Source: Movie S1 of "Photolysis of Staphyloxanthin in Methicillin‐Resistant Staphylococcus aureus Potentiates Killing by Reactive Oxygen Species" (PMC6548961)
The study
The authors image cultured MRSA without labels, using a transient absorption microscope that detects nonfluorescent, light-absorbing molecules (chromophores) naturally present in the bacteria. They also study how light acts on these bacteria and whether it could be used in treatment.

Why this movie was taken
It belongs to the first imaging experiments, which set out to tell MRSA from methicillin-susceptible S. aureus by their intrinsic chromophores. The bacteria are cultured MRSA; no drug treatment is mentioned for this movie. The pump pulses are 520 nm and the probe pulses 780 nm, measured at zero delay. There is one panel, a 3D surface plot of one field: the base is 100 x 100 pixels (size in µm not stated), and height appears to show signal intensity on an axis from 0.3 to 0.9, with colour from black through red to yellow for higher peaks. The backdrop colour outside the plot is probably only a display setting. The printed clock runs from 0.0 to 1.9 s over 20 frames, about 0.1 s apart.

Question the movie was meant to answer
What is the transient absorption signal from MRSA like across the field, and how does it behave over time under the microscope?

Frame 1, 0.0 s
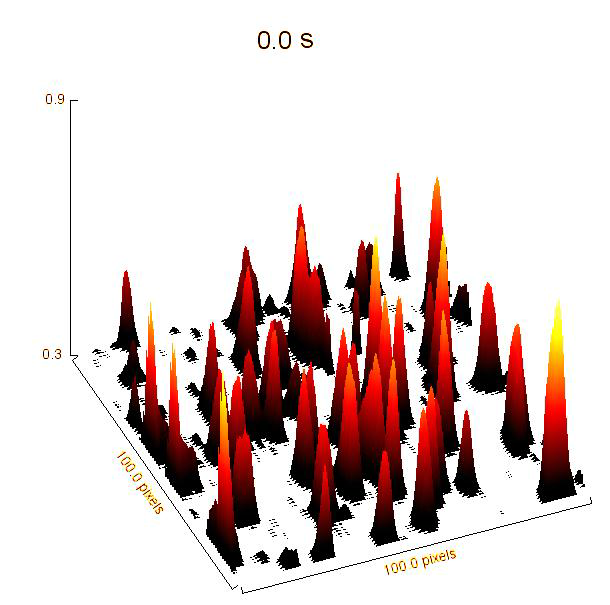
The bacteria here are MRSA: spherical cocci about a micrometre across that divide in alternating planes and so tend to stay in clusters. Each cell has a thick peptidoglycan wall around one membrane, and in most S. aureus strains that membrane holds staphyloxanthin, a golden carotenoid. In other work, its conjugated chain quenches reactive oxygen species and stiffens the membrane, protecting the cell from host oxidants. That makes staphyloxanthin the likeliest source of this label-free signal, though haem proteins such as cytochromes could contribute and one wavelength pair cannot separate them. The 520 nm pump excites the pigment and the 780 nm probe reads the short-lived change in absorption, so peak height reports roughly how much intact, excitable chromophore lies in the focus. The experiment asks whether that signal holds as the lasers keep illuminating the cells.

At the start, the chromophore is abundant and confined to the bacteria: dozens of sharp peaks rise from a nearly empty background, some standing alone and others fused at the base, probably touching cocci or small clumps. Heights vary several-fold above the 0.3 floor, which may reflect differences in pigment content, focal depth or cells stacked together. Cells with signal below 0.3 would be hidden.

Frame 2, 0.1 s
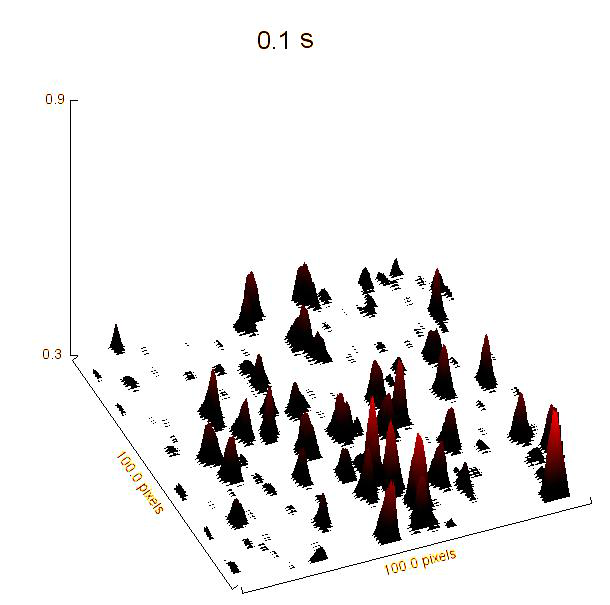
The MRSA lose much of their chromophore signal within a tenth of a second, most simply because the lasers are destroying the pigment. Almost every peak shrinks, many to less than half their height above the floor, and several strong ones along the left edge nearly vanish. Because the floor is 0.3, the fraction of total signal lost is smaller than it looks, and vanished peaks need not mean empty or lost cells.

Many surviving peaks stay in place, so the cocci have probably not moved; a focus shift should brighten some cells, and none clearly does. Carotenoid excited singlet states relax within picoseconds and the triplets of staphyloxanthin within microseconds (PMC7080515), so reversible excitation would not accumulate from frame to frame. Probably the 520 nm light breaks staphyloxanthin's conjugated chain, as blue light does in other work (PMC7080515), removing its visible absorption. Such rapid loss favours this pigment over haem, which is usually more photostable, but does not prove it. The uneven loss may reflect local light dose or pigment density. Any membrane weakening is not visible here.

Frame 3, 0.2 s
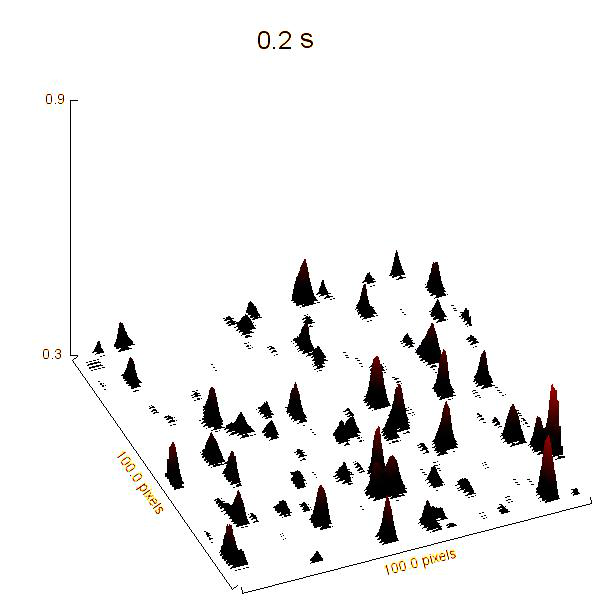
The MRSA keep losing excitable chromophore, as expected if continued pumping destroys more of the remaining pigment. The strongest cells in the central cluster shrink, one pair of tall peaks near the front collapses to a low stump, and a prominent peak toward the back falls close to the floor. The drop is smaller than in the first interval, about a third of the visible signal rather than over half, which fits a reaction that slows as intact pigment runs out, though three time points cannot define its kinetics.

The loss is not uniform: several weak spots along the left edge rise again, and one near the right edge also grows. The left-edge cells I saw nearly vanish had therefore not bleached completely. Pigment synthesis is far too slow to restore signal in 0.1 s. The pattern of peaks across the field keeps its place, which speaks against a drift of the whole sample, so local jiggling of cells, brief scan errors or noise probably cause these reversals. The field-wide decline still favours photobleaching, but single-peak changes are unreliable.

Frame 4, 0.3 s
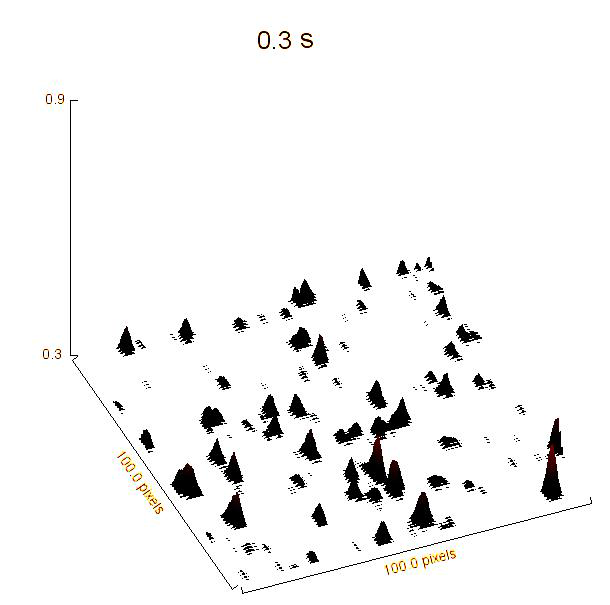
The MRSA continue to lose excitable chromophore, and many of the pigment-rich cells lose heavily. Most of the tall cells in and behind the central cluster fall by a third to a half of their height above the floor, though one neighbour in the cluster nearly holds its height. Several cells to their right sink almost to the floor, and of the two strong cells at the right edge one drops by about half and the other only modestly. Tall peaks falling most in height is expected if each pigment molecule has a similar chance of being destroyed. If densely packed excited carotenoids also react with one another, as other transient absorption work on staphyloxanthin suggests (PMC7080515), pigment-rich cells would lose a larger fraction too, but these frames cannot separate the two.

Weak cells still fluctuate: one near the left edge vanishes, while a peak appears toward the back left. The front stump I described as collapsed at 0.2 s has grown taller, so that drop was probably not all bleaching. As the remaining signal nears the 0.3 floor, noise and small shifts increasingly decide which cells show, so only the field-wide decline is a firm result.

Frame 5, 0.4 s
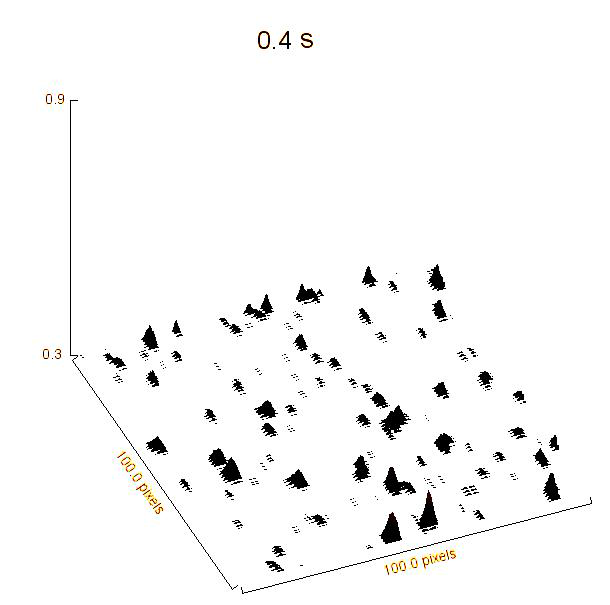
The MRSA continue to lose excitable chromophore, and the pigment-rich cells now look much more like their dim neighbours. The tallest cell of the central cluster drops close to the floor, leaving only a shorter neighbour, two strong cells near the left edge all but vanish, and both cells at the right edge lose about half their height or more. This levelling is what repeated pumping should produce if the initial differences came mainly from one light-sensitive pigment, probably staphyloxanthin.

Two cells near the front go against the trend, one holding its height and the other growing. New pigment cannot explain that in 0.1 s, so these cells or the scan probably shifted slightly, or noise raised them.

What remains above 0.3 could be intact carotenoid, a more photostable chromophore such as haem, or background noise. A lasting plateau would point to one of the last two, but this frame alone cannot show one.

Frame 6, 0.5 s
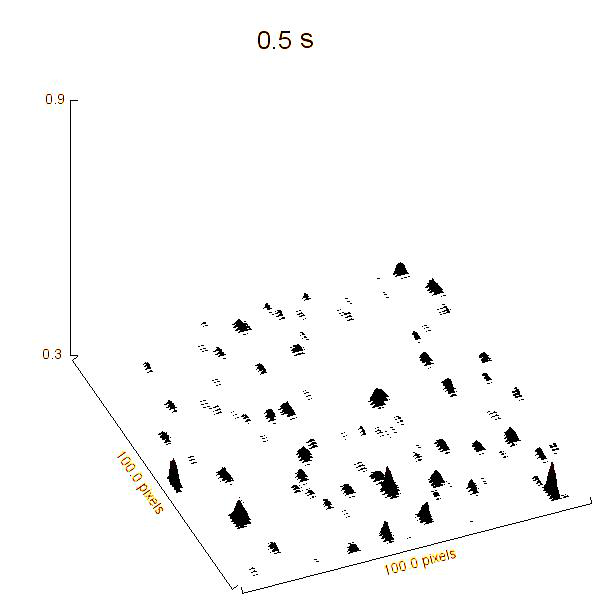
The MRSA are still losing chromophore, though less in absolute terms than before. Fewer bulky peaks remain, the groups toward the back sink, and roughly a third of the signal still visible at 0.4 s is gone. The tallest peaks, however, still reach just under about 0.4, as they did 0.1 s ago, and the last neighbour in the central cluster persists in place at about its former height. Bleaching takes away less when little intact pigment is left to absorb the pump, though the 0.3 floor hides any loss below it.

Single cells also flicker: one rises at the left edge, another near the front left grows from a faint trace, and the two strong front peaks shrink. Growth this fast cannot be new carotenoid. Most of the taller peaks, including those that rise, stand where cells showed signal within the previous few tenths of a second, far more often than chance would place them there. So these are probably the same non-motile cocci lifted above the floor by noise or small shifts, and they do not relocate. The corner peak at the right edge persists in place and is slightly taller, a candidate for a real cell or clump with residual pigment, or a more photostable chromophore.

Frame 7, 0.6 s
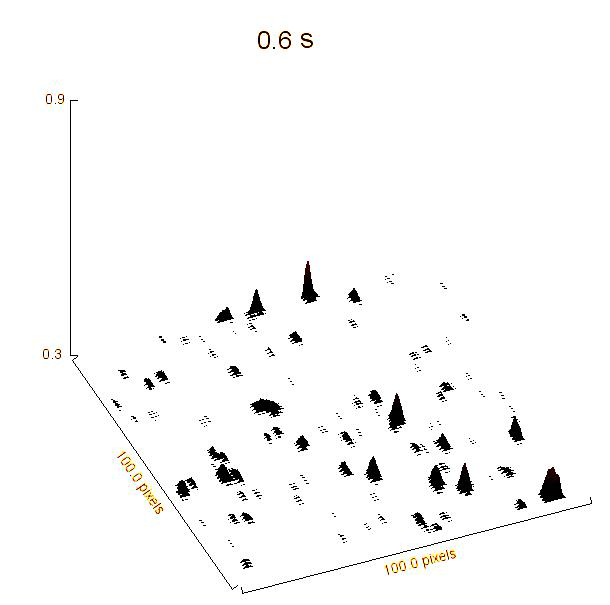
The MRSA show no clear further loss of chromophore over this interval: the tallest peaks still reach about 0.4, and signal covers a similar share of the field. One pause this short may be only flicker around a continuing decline, and slower loss below the floor would be hidden.

Individual cells change strongly. The prominent peaks near the front and left edge vanish, and others rise at the back and right of centre. Most of the risers are not at new places, however. The tallest one at the back and those right of centre and near the right edge stand where peaks stood between 0.1 and 0.5 s, and about four in five of the taller peaks match such earlier sites, against roughly one in three expected by chance. The cocci therefore seem to stay put, as cells of about a micrometre should over 0.1 s, each with a little excitable chromophore left. Noise or slight shifts then decide which of them clear the floor in a given frame; new pigment could not form this fast.

The right corner peak persists at similar height but broader, and remains a good candidate for residual chromophore. Whether that is carotenoid or haem is open, and lost signal does not show that the bacteria are dead.

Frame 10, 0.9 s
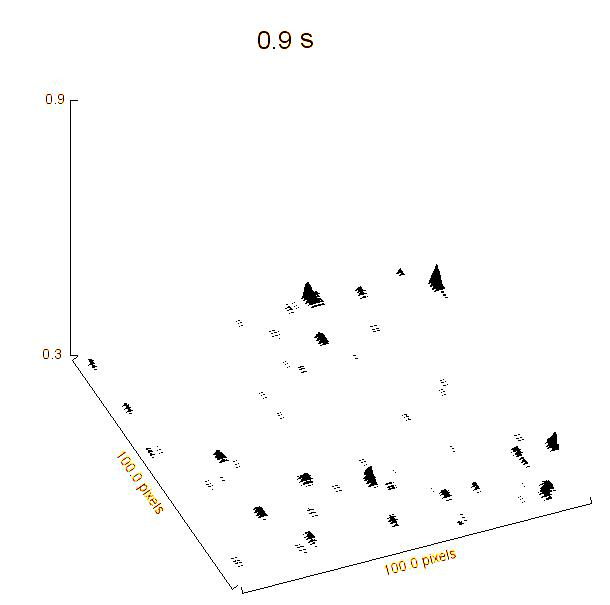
The MRSA are still losing excitable chromophore, though far more slowly than in the first tenths of a second. The signal above the 0.3 floor shrinks at each step through 0.7, 0.8 and 0.9 s, to somewhat over a third of what showed at 0.6 s, and the tallest peaks reach only about 0.36, down from about 0.4. The level stretch at 0.6 s was therefore a pause within a continuing decline. Steady detector noise alone should push a similar number of peaks above the floor each time, so this steady thinning suggests that noise was riding on cell signal that is itself still sinking. About two thirds of the peaks that remain stand at positions that held signal in the preceding frames, twice what chance would give, which also points to real cells. A slow tail is expected as intact pigment runs out, or where cells receive a weaker light dose, although drifting focus or laser power could contribute.

The right corner peak also shrinks to a low stump, so it no longer stands out as a photostable chromophore. That favours a bleachable pigment, probably staphyloxanthin, over haem for most of the visible signal. If the carotenoid is breaking down, these cells may be losing antioxidant protection, but their physiology is not measured here.

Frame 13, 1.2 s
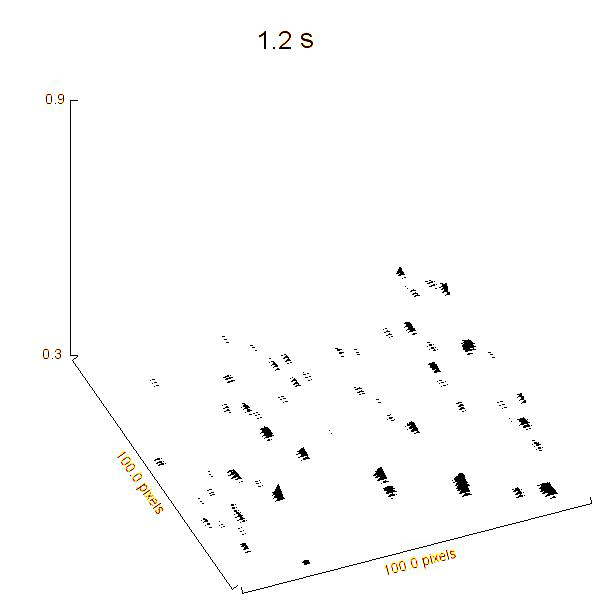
The MRSA show no clear further loss of chromophore over this interval, so most of the pigment that stood above the 0.3 floor at the start has probably already been destroyed by the pump light. The decline that ran to 0.9 s has levelled off: the signal above the floor stays the same through 1.0, 1.1 and 1.2 s, and the tallest peaks reach about 0.35 rather than 0.36, a difference no larger than the usual flicker.

The two tallest peaks at the back have shrunk away or nearly so, while others appear toward the front and right. Matches with earlier cell positions are now little better than chance, so noise accounts for more of what shows than it did before. The right corner stump comes and goes, so it says little about carotenoid versus haem.

What remains is probably mostly noise on a weak residue of pigment or haem. A level reached after so much light fits either a pool that bleaches poorly or a limit set by the noise, and signal below the floor cannot be followed. Bleached cells may still be present, and alive, below the floor.

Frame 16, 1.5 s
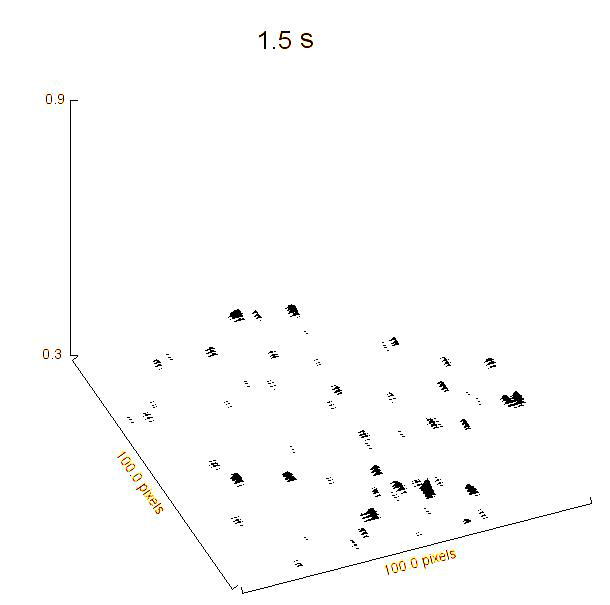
The MRSA show no lasting change in chromophore over this interval. The signal above the floor rises by roughly a third at 1.3 and 1.4 s and falls back by 1.5 s, with few peaks clearing about 0.36, so the level is flickering around a plateau with no further trend.

The steady low level means the cells regain no measurable pigment under continued illumination. That fits lasting chemical damage to the carotenoid chain better than a brief excited state, although recovery in the dark is untested here. Rebuilding staphyloxanthin takes a chain of enzymes and would be far slower than this movie.

A stable residue of haem or protected carotenoid should reappear at fixed cell positions, and there is some sign of that. At 1.3 and 1.4 s two of the larger spots right of centre keep their places, the one toward the back standing where a strong cell stood at 0.1 s, and about half of the peaks fall on sites that showed signal in the first tenths of a second, somewhat more than chance would give. By 1.5 s that excess has faded, so noise still sets much of what shows, but a weak residue in the cells probably lies beneath it.

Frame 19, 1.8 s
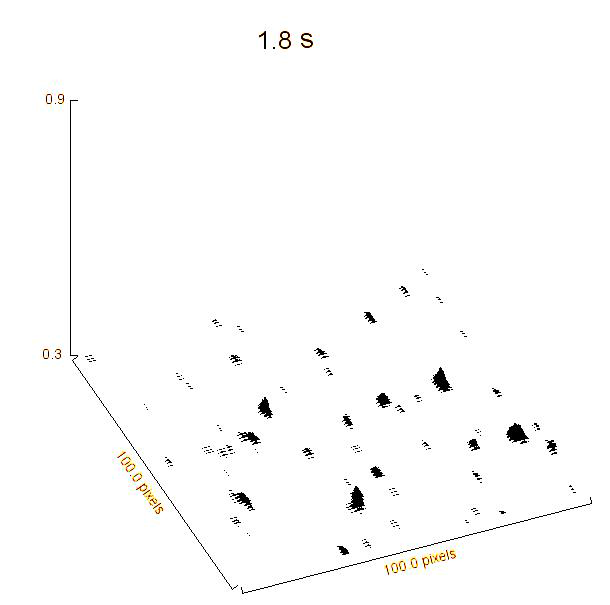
The MRSA again show no clear change in excitable chromophore: about as many low peaks clear the floor, and the tallest still reach only about 0.36. The cells' strong starting signal was lost almost entirely within the first half second or so and has not returned under continued illumination. That pattern still fits photobleaching of a light-sensitive pigment, probably staphyloxanthin, with no measurable replenishment.

Many peaks again come and go from moment to moment, as noise would make them. One spot, right of centre and toward the back, is different: it stays in place, weak at 1.5 and 1.6 s and then taller at 1.7 and 1.8 s. The same place held a strong peak at 0.1 s and has shown signal in most frames since, including eight of the nine from 1.0 s on if faint traces are counted, which is more than chance overlap gives. A cell or clump there has probably kept a little carotenoid or a more photostable chromophore such as haem, with noise or slight shifts setting its height, since it could not make pigment this fast. Which of the two it is cannot be read from one wavelength pair, nor whether the bleached bacteria are weakened or dead.

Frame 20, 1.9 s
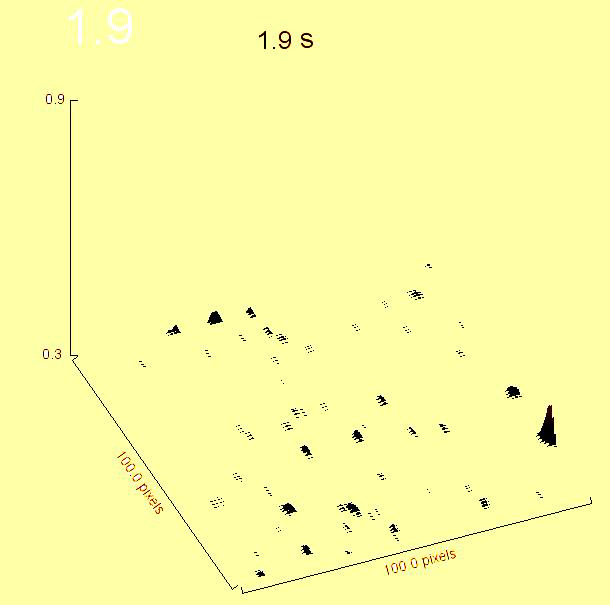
The MRSA as a population still show no return of excitable chromophore: slightly fewer peaks clear the floor than before, and most are small. Over the whole movie, the abundant early signal has fallen to a few percent of what first stood above the floor, most of it within the first half second, which fits photobleaching of staphyloxanthin or a similarly light-sensitive pigment.

One peak at the right edge of the field breaks the pattern, reaching almost 0.4, above the roughly 0.36 of most recent peaks. It stands almost where a strong cell stood at 0.2 and 0.3 s, and where weaker signal showed at 0.4, 0.9 and 1.8 s. A cell there probably holds some unbleached or photostable chromophore, raised by noise or a slight shift into focus; because the peak is cut off by the edge, its height is uncertain, and no later frame can test it. Carotenoid synthesis cannot explain the rise in 0.1 s.

The spot right of centre and toward the back is below the floor, but it has dipped out of sight before and come back, so its absence in one frame does not argue against residual chromophore there. Pigment identity and cell survival remain untested by this movie.

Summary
MRSA cocci carry a light-absorbing molecule, most likely staphyloxanthin, a membrane carotenoid that in other work quenches reactive oxygen and stiffens the membrane. The 520 nm pump excites it, and the 780 nm probe reads the excited state. The same pump light probably also breaks the pigment's conjugated chain, as blue light does in other work (PMC7080515).

At 0.0 s the bacteria give dozens of strong, localized signals, the tallest between 0.7 and 0.8. By 0.1 s over half of the signal visible above the 0.3 floor has gone, and it then falls by about a third every 0.1 s to 0.5 s. After a short pause it sinks further until about 0.9 s and then levels off, at a few percent of the start, through 1.9 s. The cells do not move: most taller peaks between 0.5 and 0.9 s flicker at positions where cells showed signal earlier. From 1.0 s noise weighs more, but peaks still fall on early cell positions more often than chance, including a spot right of centre and a late peak of almost 0.4 at the right edge. So a weak residue probably remains in some cells. Pigment identity and bacterial survival were not measured.

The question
The movie answers the question partly. The MRSA give a strong, patchy transient absorption signal at 0.0 s that varies several-fold between cells or small clumps. It falls steeply under illumination, as the 0.1–0.4 s frames show, reaches a low plateau by about 0.9 s, and does not recover as a population through 1.9 s.

The cause is less certain. Photobleaching of a carotenoid explains the field-wide, lasting loss better than sideways drift, since the pattern of cells keeps its place, or reversible excitation, which lasts microseconds at most. A slow focus change is not excluded, and the movie has no dark or low-power control. The 0.3 floor hides weaker signal and prevents a reliable decay law. One wavelength pair cannot name the chromophore, and without susceptible S. aureus the movie cannot show a difference between strains.

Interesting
First, the cells differ several-fold in starting signal. Clonal cocci may carry unequal pigment, perhaps through variable SigB activity, which drives staphyloxanthin genes. Confidence is low, since focus and clumping also vary signal. Imaging a single layer of cells in depth alongside a SigB reporter would test this.

Second, the loss is very fast, with much gone by 0.1 s. Other transient absorption work suggests that staphyloxanthin packed in membrane domains bleaches by reactions between pairs of excited triplets (PMC7080515). That predicts that pigment-rich cells lose a larger fraction early. The fast loss is clear, but this movie cannot test the mechanism. Decay could be measured without a floor at several pump powers and pigment levels, with a pigmentless crtM mutant showing how much signal needs staphyloxanthin.

Third, a little signal outlasts the bleaching at fixed cell positions. It could be carotenoid too sparse to react in pairs, pigment shielded from the light, or a photostable haem. Confidence is moderate that a residue exists, low for its identity. A crtM mutant and haem-deficient cells under the same light would separate these. In other work blue-light bleaching leaves stationary-phase MRSA with leaky membranes and more sensitive to peroxide (PMC7080515); whether the brief 520 nm dose here does so could be tested by following signal in the dark for minutes to hours, with membrane leakage and peroxide survival.

